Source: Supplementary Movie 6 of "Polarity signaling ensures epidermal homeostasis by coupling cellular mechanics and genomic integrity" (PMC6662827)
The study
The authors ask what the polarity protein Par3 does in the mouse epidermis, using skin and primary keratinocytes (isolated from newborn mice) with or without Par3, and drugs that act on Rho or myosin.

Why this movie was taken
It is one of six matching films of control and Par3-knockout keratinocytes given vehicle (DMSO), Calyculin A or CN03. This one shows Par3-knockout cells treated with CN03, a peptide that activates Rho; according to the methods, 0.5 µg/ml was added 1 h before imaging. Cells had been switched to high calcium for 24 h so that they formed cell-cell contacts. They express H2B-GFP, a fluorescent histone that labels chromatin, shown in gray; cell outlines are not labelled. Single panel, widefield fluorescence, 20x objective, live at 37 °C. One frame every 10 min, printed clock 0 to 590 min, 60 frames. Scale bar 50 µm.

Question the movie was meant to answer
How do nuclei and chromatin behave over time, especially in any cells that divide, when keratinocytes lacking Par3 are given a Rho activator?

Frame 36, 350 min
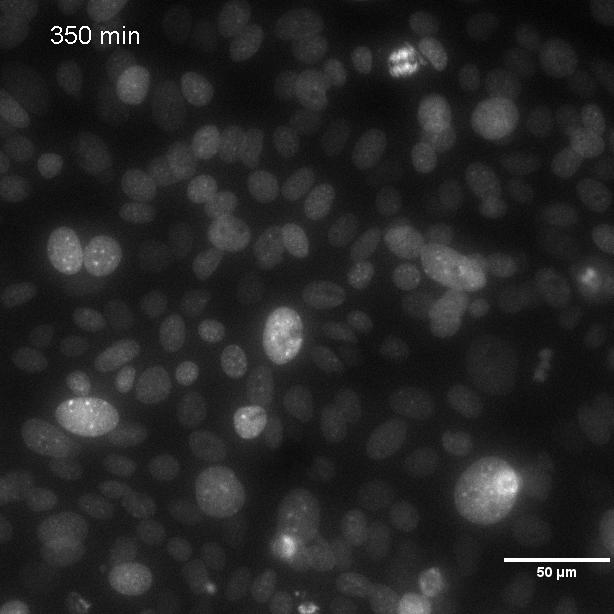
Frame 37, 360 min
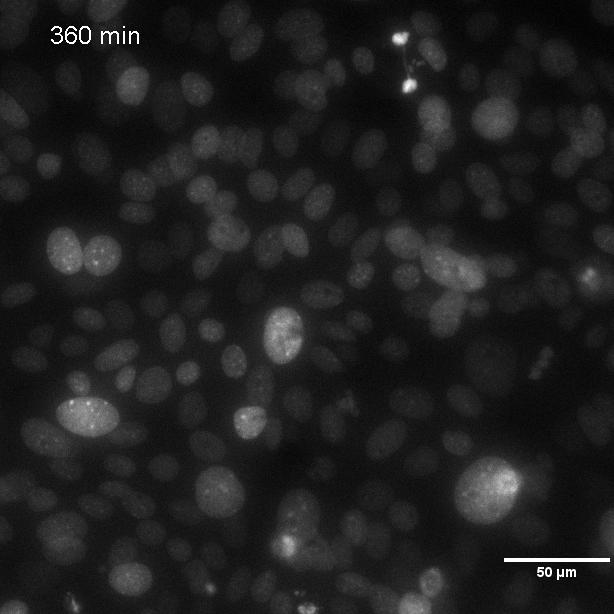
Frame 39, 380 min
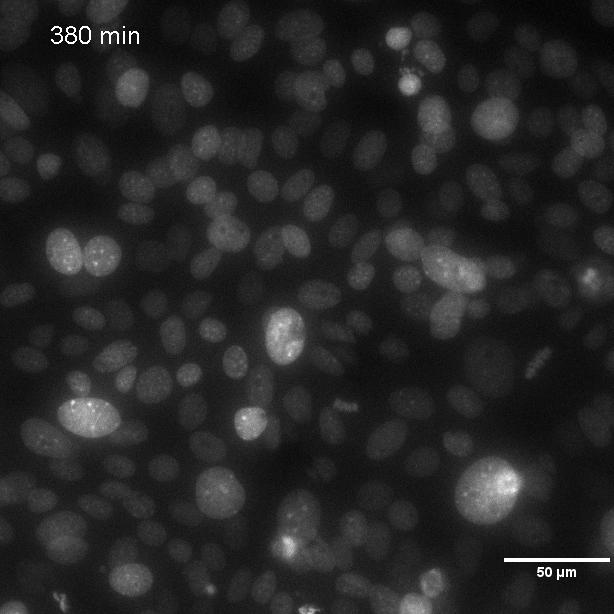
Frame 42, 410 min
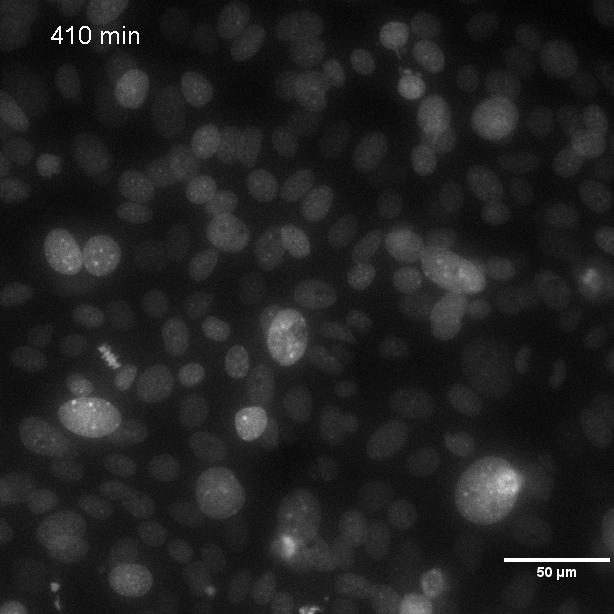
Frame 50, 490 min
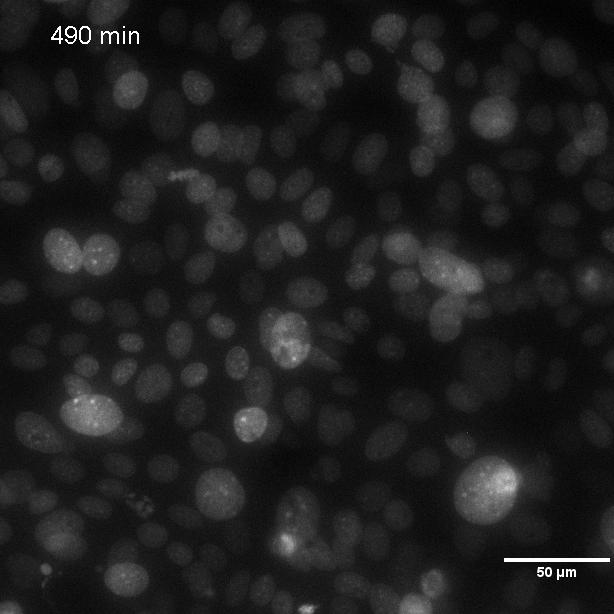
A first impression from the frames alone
A giant nucleus gathers its chromatin from two masses, divides with a bridge, and leaves daughters whose pointed tips face each other for hours. Seen: a nucleus at least 30 µm long turns granular at 280 min. Its chromatin gathers, by way of two masses (note 6), into a plate about 20 µm long, which splits at 350 min. At 360 min a thread and stray pieces lie between the sets. Both daughters re-expand, yet tapered tips still face each other at 590 min, and a faint line seems to join them in late frames. Established: merotelic attachments made while extra poles cluster can produce lagging chromatin, and chromatin bridges can delay abscission. Inference: the daughters may still be tethered by a chromatin strand or intercellular bridge more than 3 h after anaphase. High Rho and actomyosin tension might stabilise that tether or pull on it. The background mentions neither polyploid divisions nor persistent bridges.

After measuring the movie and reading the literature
Giant cell's daughters keep facing tips for hours
In one skin cell with a giant nucleus, a strand of chromatin joined the two daughters as they separated, and their nuclei stayed drawn into points facing each other for nearly four hours; whether they were still tied together could not be shown, because no strand is visible across the last gap.

What could not be shown comes first. The late line said to join the two daughters is not established: across the gap from 430 min on, signal is within the range of random places, and a dark/bright background edge runs there. The test is weak, so a thin strand is not excluded. There is no membrane, envelope, pole or kinetochore label, so an intact tether, late abscission and merotely are untested.

What is seen is one division. A nucleus of about 526 µm², against a median of 111 µm² for singly segmented nuclei, condenses at 280 min, shows two chromatin masses at 290 min, one clump at 300 min, then a plate about 22 µm long. The two masses may be one elongated nucleus or two overlapping ones. Anaphase comes at 350 min. At 360-370 min a chromatin strand with fragments lies between the sister sets; by threshold it is continuous only at 370 min and parted again by 380 min. Both daughters then keep a tail where the strand had been, to the end of the film.

The nuclei move from 23 to 33 µm apart. The gap between tips reads 3.4-3.8 µm at 390-430 min and 3.5-4.0 µm at 500-590 min; readings of 6-8 µm lie between, at least four of them with the lower tail lost from the mask. The tips drift the same way. I read this as tips held at a shared point, at about 60%; an early break with slowly relaxing tails gets about 35%.

In this film 1 of 11 divisions does this. One more pair, in the Par3-knockout DMSO film, keeps facing tips and a faint link for 790 min, so the Rho activator is not needed. No clear case appears in the events viewed from the other films, but follow-up was often short. Two pairs cannot be tied to genotype, drug or cell size.

The source paper counts 'lagging strands', shows one that looks alike, and pools classes for CN03; the passages found do not follow the daughters. Nearest in print, nuclei stretched by intact bridges and RhoA's protection of bridges are known, as are bridge lifetimes near 10 h and breakage during mitosis.

This is a clear example of a known event in a giant mouse keratinocyte. Imaging a membrane marker with BAF or LAP2 would decide whether the tips are still joined.

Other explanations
1. The strand broke or was cut at about 380-430 min and the tails are slow-relaxing remnants (about 35%). For: the gap appears then, no later ridge, and breaks during mitosis are documented. Against: the gap is not wider at 590 than at 420 min although the nuclei are farther apart. 2. Overlapping neighbours or chance facing (under 5%). Against: tips are followed from the strand frame by frame. 3. The late line is a background edge: likely for the line, but does not explain the tails. 4. The two masses are either one elongated nucleus or two overlapping nuclei of one cell; cannot tell. A second rounded lobe appears between frames 20 and 28. 5. Merotely with pole clustering: untested, no pole or kinetochore label; fused or entangled chromosomes would look the same.

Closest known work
Nearest, PMC12528419 (passages opened): human cells with chromatin bridges have nuclei stretched toward the bridge; strong deformation needs an intact bridge; RhoA protects bridges through actin patches. Differs: cultured human lines with membrane and LAP2b labels; no giant keratinocyte, Par3 loss or CN03. PMC7347108 (passages opened): bridges last a median of about 10 h, rarely break in less motile cells, and break by actomyosin force. Differs: induced bridges, GFP-BAF. PMC8505897 (passages opened): some bridges break in mitosis, others persist; supports rival 1. Not opened, search listing only: PMC12940321, PMC8160109, PMC8699595 (reviews) and PMC3343085 (telomere dysfunction and polyploidy). Left as new: only that this is seen in one giant primary mouse keratinocyte lacking Par3.

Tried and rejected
A minimum-cost path for strand continuity strayed onto a neighbour's halo in most frames from 51, so it was not used late. A first mitosis detector was swamped by drift, a second returned no output; one on registered stacks replaced them. Integrated chromatin was not used for ploidy: plate signal varied about 20-fold between divisions and the giant plate saturates. The solidity test failed: the bridged upper daughter scored 0.954, so no strong shape change by that measure, and the reference nucleus had merged with neighbours.

